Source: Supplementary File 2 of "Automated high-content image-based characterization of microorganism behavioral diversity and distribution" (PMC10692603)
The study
The authors mix three soil microbes in water, expose them to a potassium gradient in a microchamber, and use automated image analysis (TrackMate) to sort cells by size and track each species.

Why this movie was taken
It is one of the replicate recordings used for tracking. The suspension contains Phytophthora parasitica zoospores (over 10 µm), the ciliate Vorticella microstoma (over 30 µm; free-swimming forms are ellipsoidal, sessile forms more circular) and Enterobacter aerogenes bacteria (about 2 µm, the smallest spots). KCl (0.5 µl, 500 mM) was added at a lateral inlet, described as lying toward the top of the image, and spreads by diffusion; filming began at 5 min. Single bright-field panel, 10x, no fluorescent labels. 143 frames, stated interval 0.0735 s; printed clock 0.00 to 9.94 s. Scale bar 100 µm.

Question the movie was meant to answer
How is each species distributed and how does it move, and does this vary with position relative to the KCl source or to other cells?

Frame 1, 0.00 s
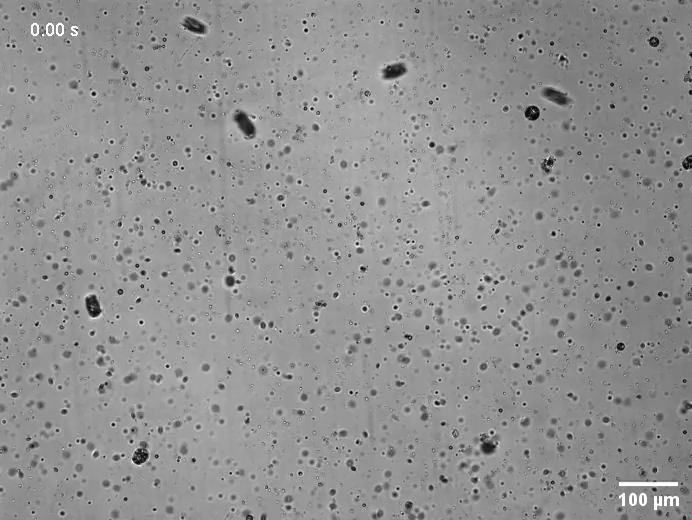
The system is a mixed community of three swimmers sharing water with a potassium gradient. *Phytophthora* zoospores are wall-less cells driven by two flagella, and they normally swim to find a host root before encysting. *Vorticella* filters bacteria while attached and disperses as a ciliated free-swimming form. *Enterobacter* swims with rotating flagella and is potential ciliate prey. In other work, K+ gradients repel *P. parasitica* zoospores and promote their aggregation (PMC7409359). This recording asks whether K+ or neighbouring cells alter each species' distribution and motion.

Five minutes after KCl addition, ions could have diffused roughly a millimetre, about the width of this field, so the cells probably already sit in a gradient, which bright field cannot show. The elongated bodies, about 40–50 µm long, fit free-swimming *Vorticella*; four of the five lie in the part nearest the source. Rounder, granular bodies may be attached or contracted ciliates, or resting cysts, which in *V. microstoma* are round and about 29 µm across (PMC13731103). Zoospore-sized cells are abundant, with many of the broader profiles in the middle and far regions, loosely grouped rather than tightly aggregated. Defocus enlarges some spots, so size alone is imperfect identification. The finest specks fit bacteria, some in small patches. One frame cannot show who is swimming, or whether this uneven distribution reflects K+.

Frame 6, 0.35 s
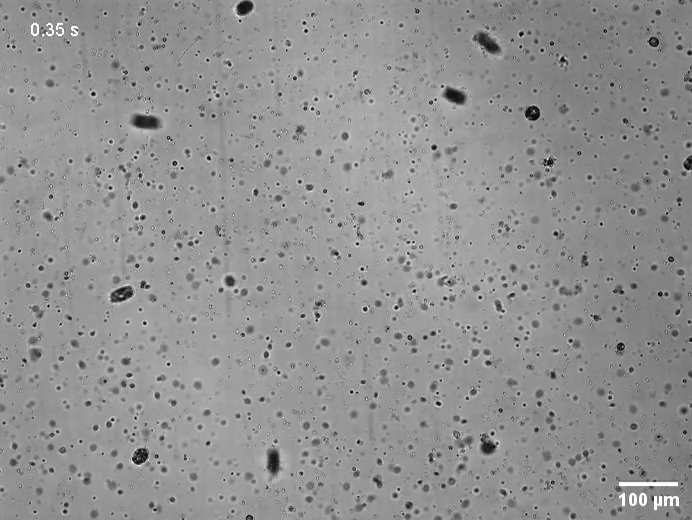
The free-swimming *Vorticella* are cruising under ciliary power, and their paths show no common response to K⁺. The round granular bodies stay fixed, so bulk flow is not carrying the ciliates. The fastest cells cover about 150–170 µm in 0.35 s, over 400 µm/s. Of the four nearest the source, two move toward that edge, one runs parallel to it and one curves away. A sixth enters from the far side at 0.14 s and heads sourceward. The earlier clustering near the source may therefore be a passing snapshot rather than attraction.

The slower granular ciliate turns through roughly a right angle or more, advancing only about 50 µm. Uneven ciliary beating would steer it this way; its briefly shorter profile probably reflects tilting rather than contraction.

Zoospore-sized cells swim throughout the middle and far regions, but in the roughly 250 µm nearest the source almost all such bodies stay put. *P. parasitica* zoospores move away from K⁺ toward water below about 1–4 mM (PMC7718214), so this gap is probably a zone they avoid or have lost motility in, although no KCl-free water is here for comparison. The ciliates cross it freely. No tight zoospore aggregate has formed.

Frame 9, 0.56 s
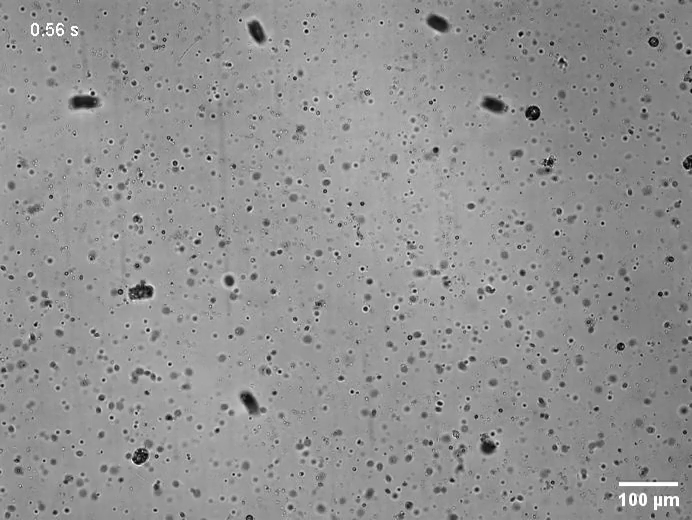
The free-swimming *Vorticella* still choose different headings, with no shared K⁺ response. Beside the source edge, one swings its long axis, then accelerates inward from roughly 100 to 300 µm/s. This could be an avoidance turn, but the far-side swimmer still heads sourceward at about 500 µm/s while bending its path, and others near the source run mainly parallel to the edge. Gradual curving fits an asymmetric ciliary beat; the beat itself is unresolved.

The granular ciliate has eased its turn for now and advances at about 130–195 µm/s, its axis rocking only slightly. It passes over a small settled body, which reappears behind it, and overlaps a dark cluster without visibly carrying it off. Probably they lie at different depths, so overlap alone is not evidence of feeding.

One zoospore-sized cell nearby travels steadily at roughly 125 µm/s, plausible for flagellar swimming, while neighbouring specks stay put. Zoospores still form no tight aggregate.

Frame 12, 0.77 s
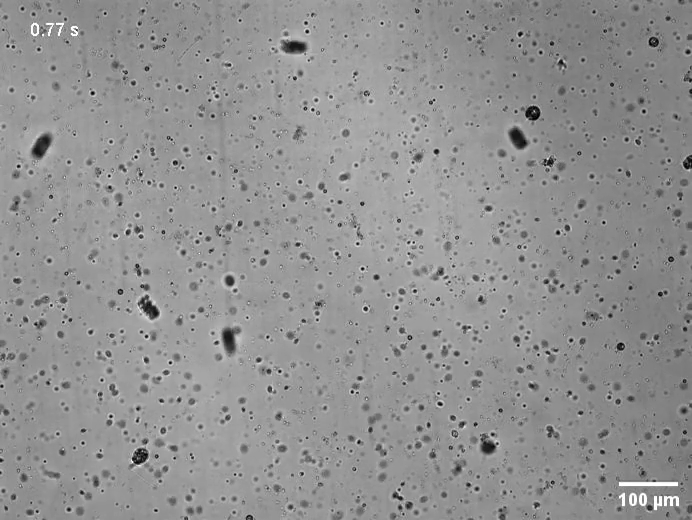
The free-swimming *Vorticella* steer by bending their paths while still moving, with no stop or backward swim. Two near the source swing from running along its edge to heading inward, at about 500 and 330 µm/s. The slower one turns beside a round fixed body without visible contact. The swimmer that had headed inward now veers parallel to the edge, while another exits across the source side and the far-side cell keeps going sourceward at about 500 µm/s. In *Paramecium*, extra K⁺ depolarises the cell and can reverse its cilia; no reversal appears here. Cells curve to either side, so helical swimming seen in projection or individual steering probably explains these turns better than a shared K⁺ response.

The granular ciliate turns further, from running along the source edge to heading away from it, at about 150 µm/s. It leaves small bodies behind in place, supporting overlap rather than feeding. Zoospore-sized cells keep rearranging without aggregating.

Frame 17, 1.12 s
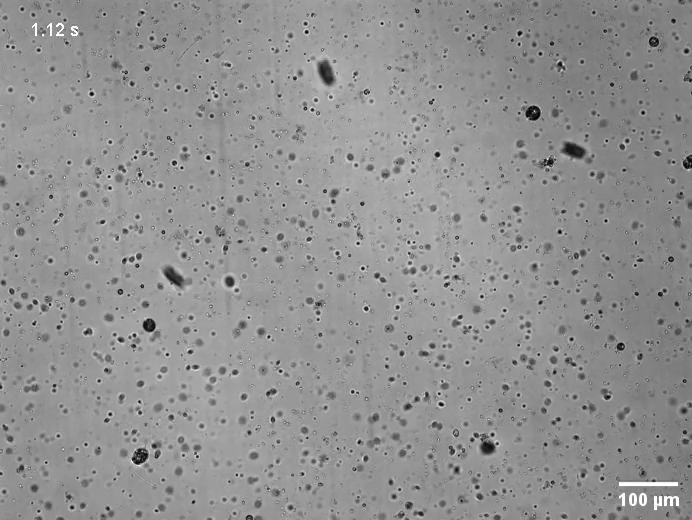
The *Vorticella* keep reorienting individually, and their turns now look three-dimensional. Beside the source edge, one swimmer drops from about 280 to 115 µm/s in projection as its profile shortens, then lengthens again and heads inward at roughly 375 µm/s. Pitching through depth would explain the paired shortening and slowing, although real ciliary slowing may contribute. A K⁺ avoidance turn is possible, but the other swimmer nearby instead swings from inward to parallel with the edge. The far-side cell still gains ground sourceward, curving past a fixed round body without contact, while another leaves sideways at nearly 500 µm/s.

The granular ciliate stops advancing and turns from oblong to round. Its final diameter roughly matches its former width, so it has probably tipped end-on, though contraction remains possible. A round outline therefore does not by itself identify a sessile form.

Zoospore-sized cells continue to rearrange, with no tight aggregate.

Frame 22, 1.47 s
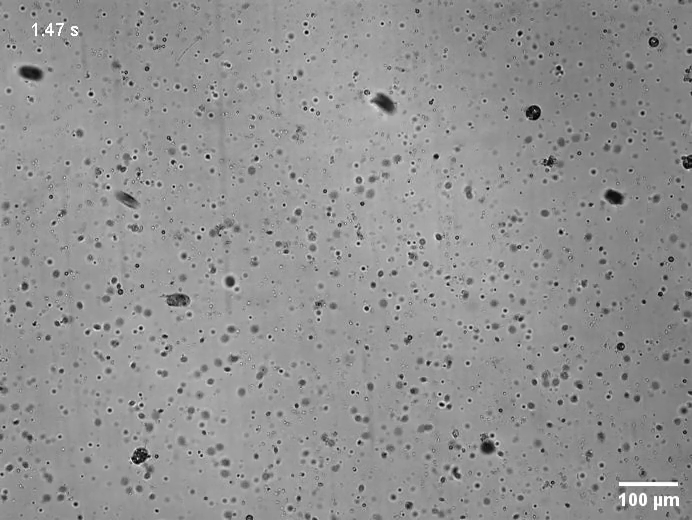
The swimming *Vorticella* are probably following helical paths, because two near the source now weave repeatedly. One swings from inward to nearly parallel with the source edge and back inward at a fairly steady 310–360 µm/s, its long axis turning with its path. The other turns inward, then back toward parallel, slowing from about 350 to 245 µm/s as its profile shortens. Such repeated swings fit corkscrew swimming better than separate K⁺ avoidance responses. The long-tracked sourceward swimmer bends sideways, while another enters beside the source and runs parallel to its edge.

The granular ciliate goes from round to oblong within about 0.15 s and darts obliquely toward the source, briefly at up to about 390 µm/s, nearly reversing its earlier course away from it. It then swings round again. *Vorticella* contracts in milliseconds but typically takes seconds to re-extend, so this quick recovery favours my earlier reading that it had tipped end-on. A turn toward the source is also the wrong direction for simple K⁺ avoidance.

Zoospore-sized cells keep changing places among settled bodies, mostly in the middle and far regions, without forming a tight aggregate.

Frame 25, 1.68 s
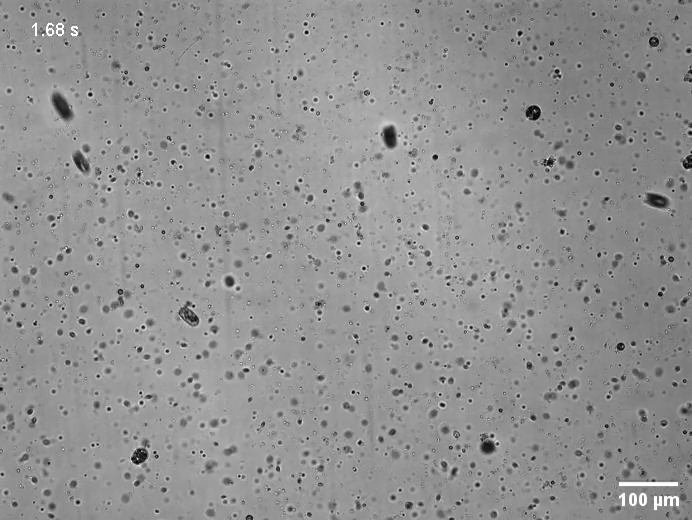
The free-swimming *Vorticella* keep steering individually, and a neighbouring pair again argues against a common K⁺ response. One cell running along the source edge swings its axis sharply inward, dipping from about 420 to 240 µm/s before recovering. Its outline barely shortens, so cilia on one side may briefly have pushed less. An avoidance turn is possible, but no backward swim appears. The second cell approaches from the inner side and bends back toward the source, easing from roughly 550 to 400 µm/s. They close to about 100 µm apart without contact.

Elsewhere, the swimmer that had shortened and slowed lengthens again and runs parallel to the edge at about 330 µm/s, supporting pitching along a helical path. Another continues inward, slowing to about 200 µm/s.

The granular ciliate stays oblong and heads away from the source at about 160 µm/s, consistent with earlier tipping rather than contraction. Zoospore-sized cells rearrange without a tight aggregate.

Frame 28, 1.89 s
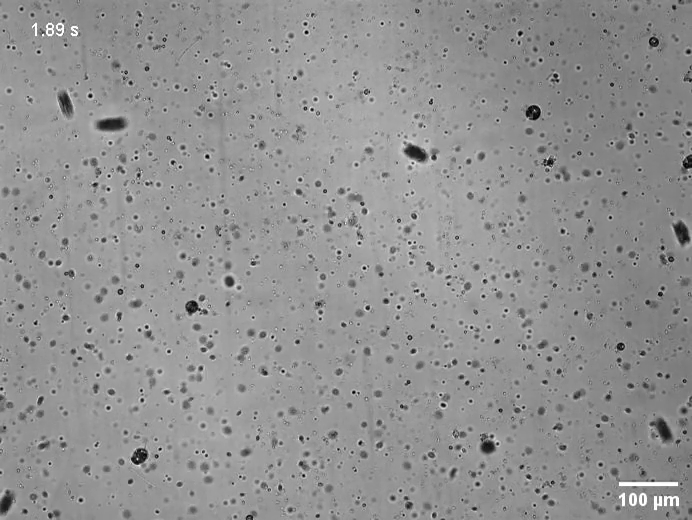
The free-swimming *Vorticella* pass at close range without stopping or reversing. The neighbouring pair closes to about 35 µm between centres, with outlines almost touching, then separates. One heads sourceward at roughly 430–500 µm/s while the other curves from inward to parallel with the source edge at a steady 440 µm/s. That turn continues after they pass, so helical swimming explains it at least as well as a response to contact; their different sharpness suggests they are at different depths.

Another swimmer rises from about 185 to 290 µm/s as its profile lengthens, again fitting a pitch through depth. One turns inward, while a newcomer from the far region heads sourceward at about 450 µm/s, so headings remain mixed along the K⁺ axis.

The granular ciliate halts, pivots and goes from oblong to round in about 0.2 s, then shifts sourceward. Its diameter again matches its former width, favouring tipping end-on, but an avoidance-type pivot is possible. Zoospore-sized cells keep rearranging without aggregating tightly.

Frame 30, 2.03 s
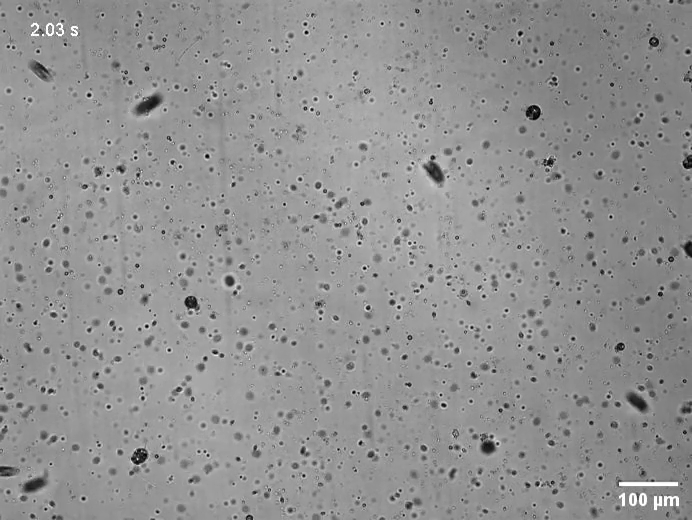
The close-passing *Vorticella* separate without stopping, and their curves run toward the K⁺ source as readily as away from it. Their centres move from about 85 to 190 µm apart. One holds roughly 500 µm/s while bending from sourceward toward sideways. The other continues its earlier turn beyond parallel until it heads obliquely sourceward, at about 475–540 µm/s. That turn outlasting the encounter favours the asymmetric ciliary drive of helical swimming over a contact reaction, and swimming up the presumed gradient argues against simple K⁺ repulsion.

Meanwhile the swimmer farther along the source side turns more steeply inward at about 300 µm/s. Two cells in the far region also bend from sourceward toward parallel at roughly 450–500 µm/s, and another enters beside one of them.

The granular ciliate stays round and creeps only about 8 µm sourceward. A cell tipped end-on could swim mostly through depth, hiding its motion, but a real pause remains possible. Zoospore-sized cells rearrange again without a tight aggregate.

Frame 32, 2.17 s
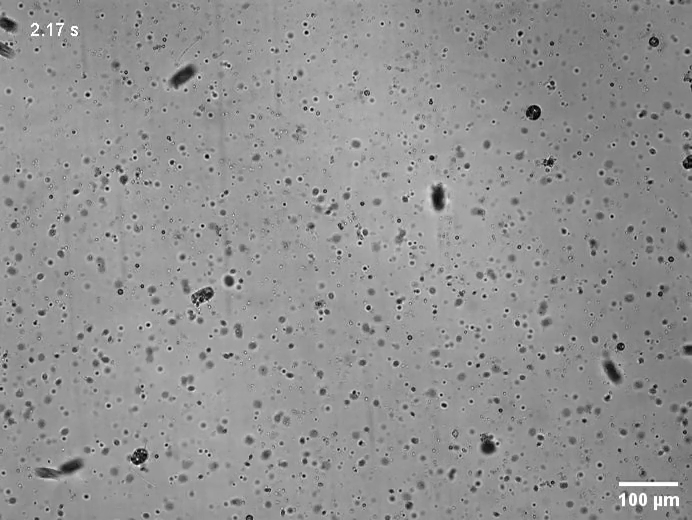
The free-swimming *Vorticella* keep moving without stopping or reversing, and one far-side cell strengthens the helical-swimming explanation. After bending toward parallel, it turns back sourceward at a steady 450 µm/s or so, its long axis swinging with its path.

Another far-side pair travels almost alongside at roughly 480 µm/s each, closing from about 55 to 40 µm between centres until their outlines nearly touch. Neither slows. They are probably at different depths, so this is not evidence of attraction or pairing. Nearer the source, headings still oppose each other: one cell heads obliquely sourceward at about 520–540 µm/s, while another becomes aligned directly away from it at about 310 µm/s. No shared K⁺ response emerges.

The granular ciliate changes from round to oblong within 0.14 s and moves off obliquely sourceward. This second rapid recovery again favours tipping over contraction, and makes its preceding "pause" probably motion through depth.

Zoospore-sized cells keep rearranging without aggregating.

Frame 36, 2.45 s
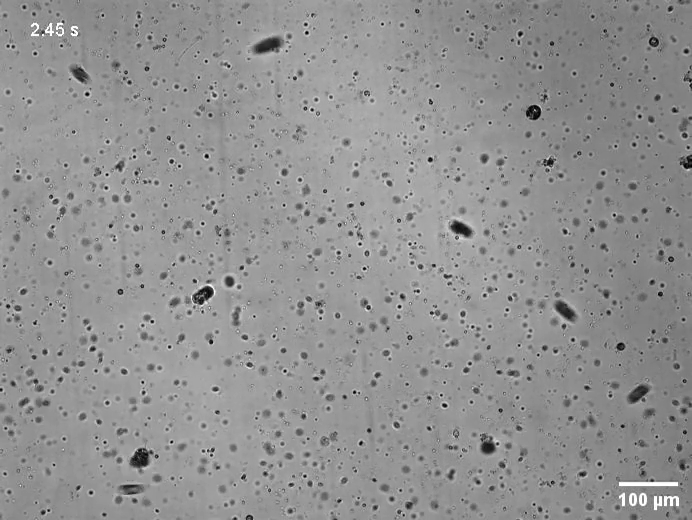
The granular ciliate has stalled, advancing less than 10 µm net beside a small fixed body while staying clearly oblong. Its granule pattern changes, so it may be rolling or shifting in depth. A cell lying this flat should not hide much forward swimming, so this pause is probably real and tipping does not explain all its stops.

The free-swimming *Vorticella* keep cruising with mixed headings along the K⁺ axis. The cell heading inward swings toward sideways, dipping from about 285 to 190 µm/s as its profile shortens, then recovering to about 310 µm/s as it lengthens, again fitting pitch through depth. On the far side, one swimmer bends sideways while still gaining ground sourceward, as a newcomer passes in the opposite direction at 400–450 µm/s.

The far-side pair diverges, arguing against pairing. One slides over or under a fixed round body without visibly displacing it, apparently slowing, though overlap hides its outline. Zoospore-sized cells still form no tight aggregate.

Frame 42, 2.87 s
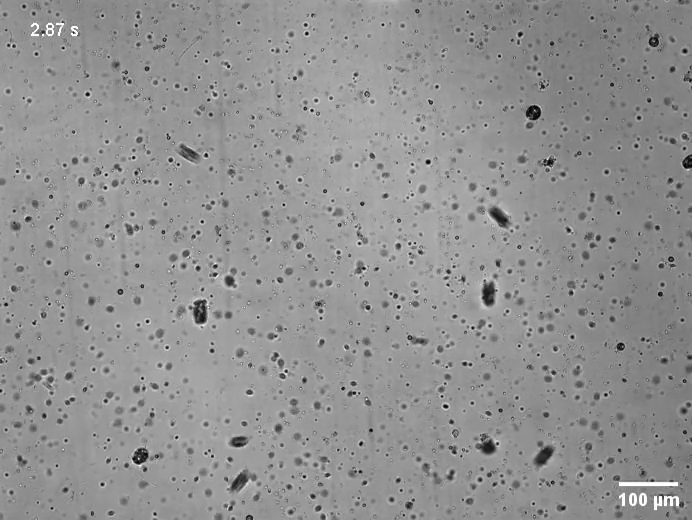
The granular ciliate's stall turns into a reorientation. It shrinks from oblong to round, then lengthens again within about 0.15–0.2 s with its axis swung round, and leaves the source at roughly 110 µm/s. It probably pivots through depth, passing end-on. Pausing, pivoting and departing resembles a mild ciliate avoidance reaction, but it shows no clear backward swim and K⁺ need not be the trigger.

The faster *Vorticella* keep swimming. Two pass about 80 µm apart, one sourceward at 430–500 µm/s and the other away at about 300 µm/s, without stopping. Near the source, another weaves from shallow to steep and back while holding about 530 µm/s, again fitting a helix; a neighbour exits sourceward.

The far-side swimmer that overlapped the round body emerges, leaving that body in place. It averaged only about 360 µm/s across the overlap, recovers to nearly 500 µm/s, then slows to about 340 µm/s as its profile shortens again. Dips about half a second apart are what a helix pitching through depth would give, so the first need not have been contact. Zoospores still form no tight aggregate.

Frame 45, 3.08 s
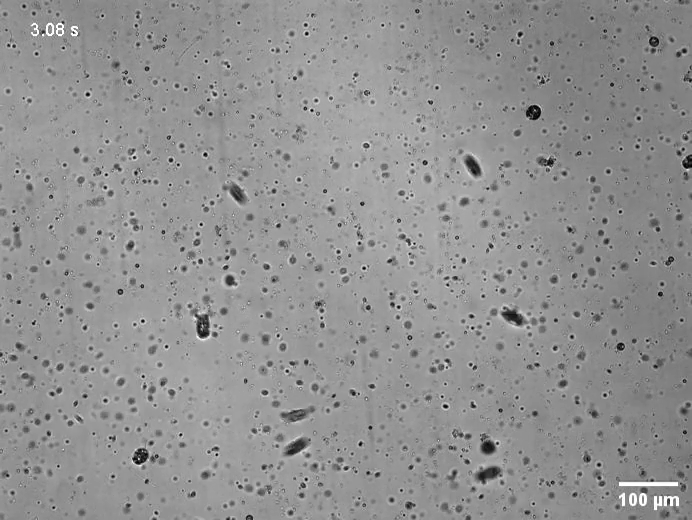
The free-swimming *Vorticella* keep cruising without stopping or reversing, and one far-side cell completes the swing expected of a helix. It had shortened and slowed to about 340 µm/s. Now its profile lengthens and it recovers to roughly 500 µm/s, so it was probably pitched through depth. A second swimmer runs alongside at about 530 µm/s, and their centres close from roughly 70 to 50 µm without contact. Because such company was brief before, this need not be pairing.

Nearer the source, one cell bends more steeply away from it at a steady 500 µm/s, while another heads sourceward at about 460 µm/s. The slower inward swimmer swings toward parallel at about 240–320 µm/s. Headings along the presumed K⁺ gradient remain mixed.

The granular ciliate holds its new course away from the source at about 110 µm/s, staying oblong and leaving small bodies behind, and only begins to bend again at the end. Its pivot thus redirected it for at least 0.2 s, though K⁺ need not have triggered it. Zoospore-sized cells rearrange without aggregating tightly.

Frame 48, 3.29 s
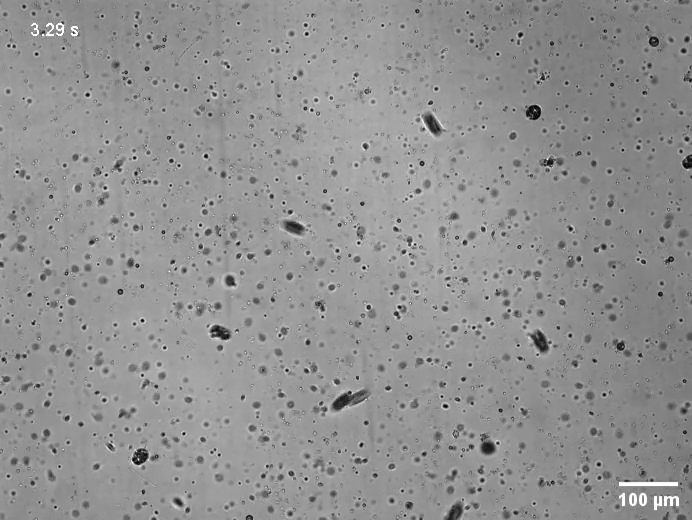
The free-swimming *Vorticella* keep cruising, and the far-side pair makes its closest pass so far without any reaction. Both cells hold roughly 510–530 µm/s sourceward and sideways as their centres close from about 50 to 25–30 µm and their outlines overlap. Neither is slowed or deflected, so they probably pass at different depths. *Vorticella* typically conjugates with an attached partner, another reason not to read this as mating.

Two others swing back the opposite way, as a helix predicts. One bends from steeply inward toward parallel with the source edge at 500 µm/s or so; another turns from near-parallel to steeply inward at about 290 µm/s.

The granular ciliate rotates again, from facing away from the source to nearly sideways, while advancing at about 130–190 µm/s.

A slender body, roughly 15–20 µm long, runs inward at about 340 µm/s. That is fast for a zoospore, so size alone may misclassify it: most zoospore-sized swimmers here move at about 120 µm/s. Other zoospore-sized cells rearrange without aggregating.

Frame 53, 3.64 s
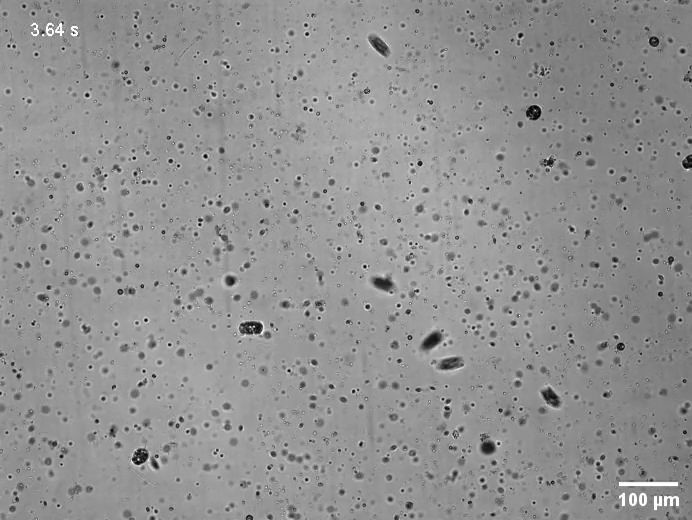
The free-swimming *Vorticella* pair separates after overlapping for about 0.3 s, with neither cell stopping or reversing. Both advance sourceward and sideways at roughly 440–540 µm/s, then fan out to about 45–50 µm between centres. Merged outlines make it uncertain which cell is which, but their quick parting again fits passing at different depths rather than mating.

Another swimmer keeps weaving at about 500 µm/s, first steeper away from the source, then shallower. Since it already made a similar swing, a helix repeating several times per second is more plausible than repeated K⁺ reactions. The slower one goes straight inward, then sideways, at about 270 µm/s, while a cell near the source curves sourceward at about 460 µm/s.

The granular ciliate completes its turn and runs parallel to the source edge at up to about 220 µm/s, then slows to about 65 µm/s.

A slim body roughly 20 µm long swims nearly straight sourceward at about 220 µm/s, plausible for a zoospore, and ends beside a fixed round body without displacing it. Zoospore-sized cells still form no tight aggregate.

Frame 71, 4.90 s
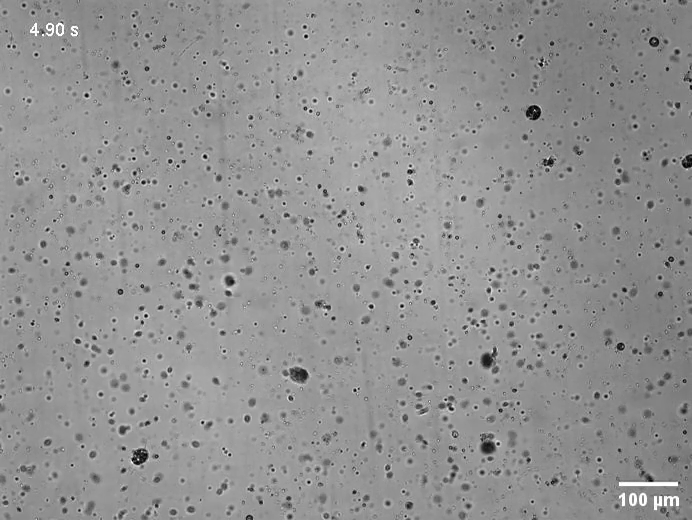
One free-swimming *Vorticella* has stopped, the first of the fast swimmers seen to do so. Beside two companions in the far half, it swings its axis inward and slows to about 250–340 µm/s. At 3.99 s a third swimmer, travelling at about 550 µm/s, overlaps its outline; by 4.06 s it is round, then holds within roughly 10 µm for over 0.8 s. Its slowing began some 0.2 s before the overlap, so contact is a possible trigger for the stop but not for the turn. Its diameter, about 25 µm, is near a swimmer's width, so it has probably pitched end-on, perhaps against the chamber wall. Contraction or early settling is possible, but no stalk is resolved. Since its companions keep swimming, a shared K⁺ trigger is unlikely.

The others leave in different directions: one sourceward, two sideways at 480–560 µm/s, and one weaving away from the source at about 300 µm/s. The granular ciliate turns inward, then sideways again.

The slim, zoospore-like body abandons its straight run at about 4.0 s and loops within some 30 µm. Other zoospore-sized cells swim mostly straight in the middle and far regions, but many reaching the edge of the nearly swimmer-free zone, about 260 µm from the source side, bend or turn back. That fits K⁺ repulsion.

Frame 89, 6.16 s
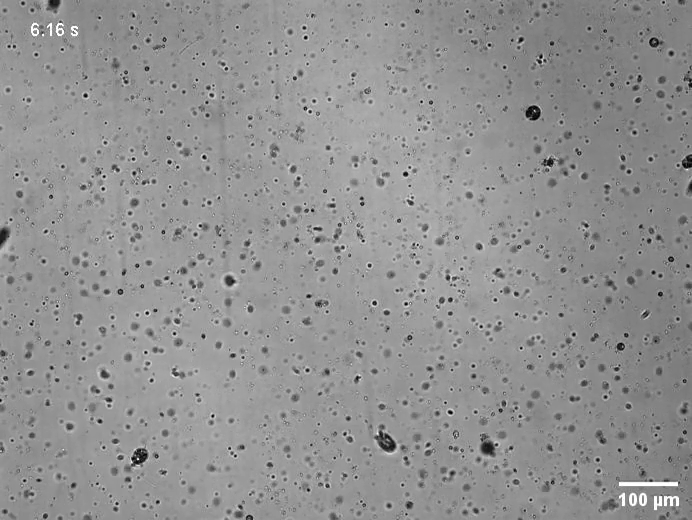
The stopped *Vorticella* resumes swimming, so its pause was temporary. It lengthens within about 0.2 s and shifts about 35 µm away from the source, then swings round and leaves sourceward and sideways at about 410–570 µm/s. So quick a recovery weakens my contraction and settling options and favours an end-on pause or a brief avoidance pivot. Zoospore-sized bodies lying against it scatter as it goes; none is clearly carried off.

Its axis then alternates between steep and shallow about every 0.4 s while its overall course holds. A second *Vorticella*, entering from the source side and heading away, weaves with much the same period at about 400–500 µm/s. Matching swings in opposite directions along the presumed K⁺ gradient are the best evidence yet for helical swimming.

The granular ciliate also rocks its axis while moving obliquely away, averaging about 180 µm/s.

A slender, zoospore-sized body runs sideways and somewhat sourceward at about 340–380 µm/s, roughly three times the usual zoospore-sized swimmer, so it may be another organism. The looping zoospore-like body keeps looping while its patch drifts about 100 µm sourceward. Other zoospore-sized cells rearrange without tight aggregation.

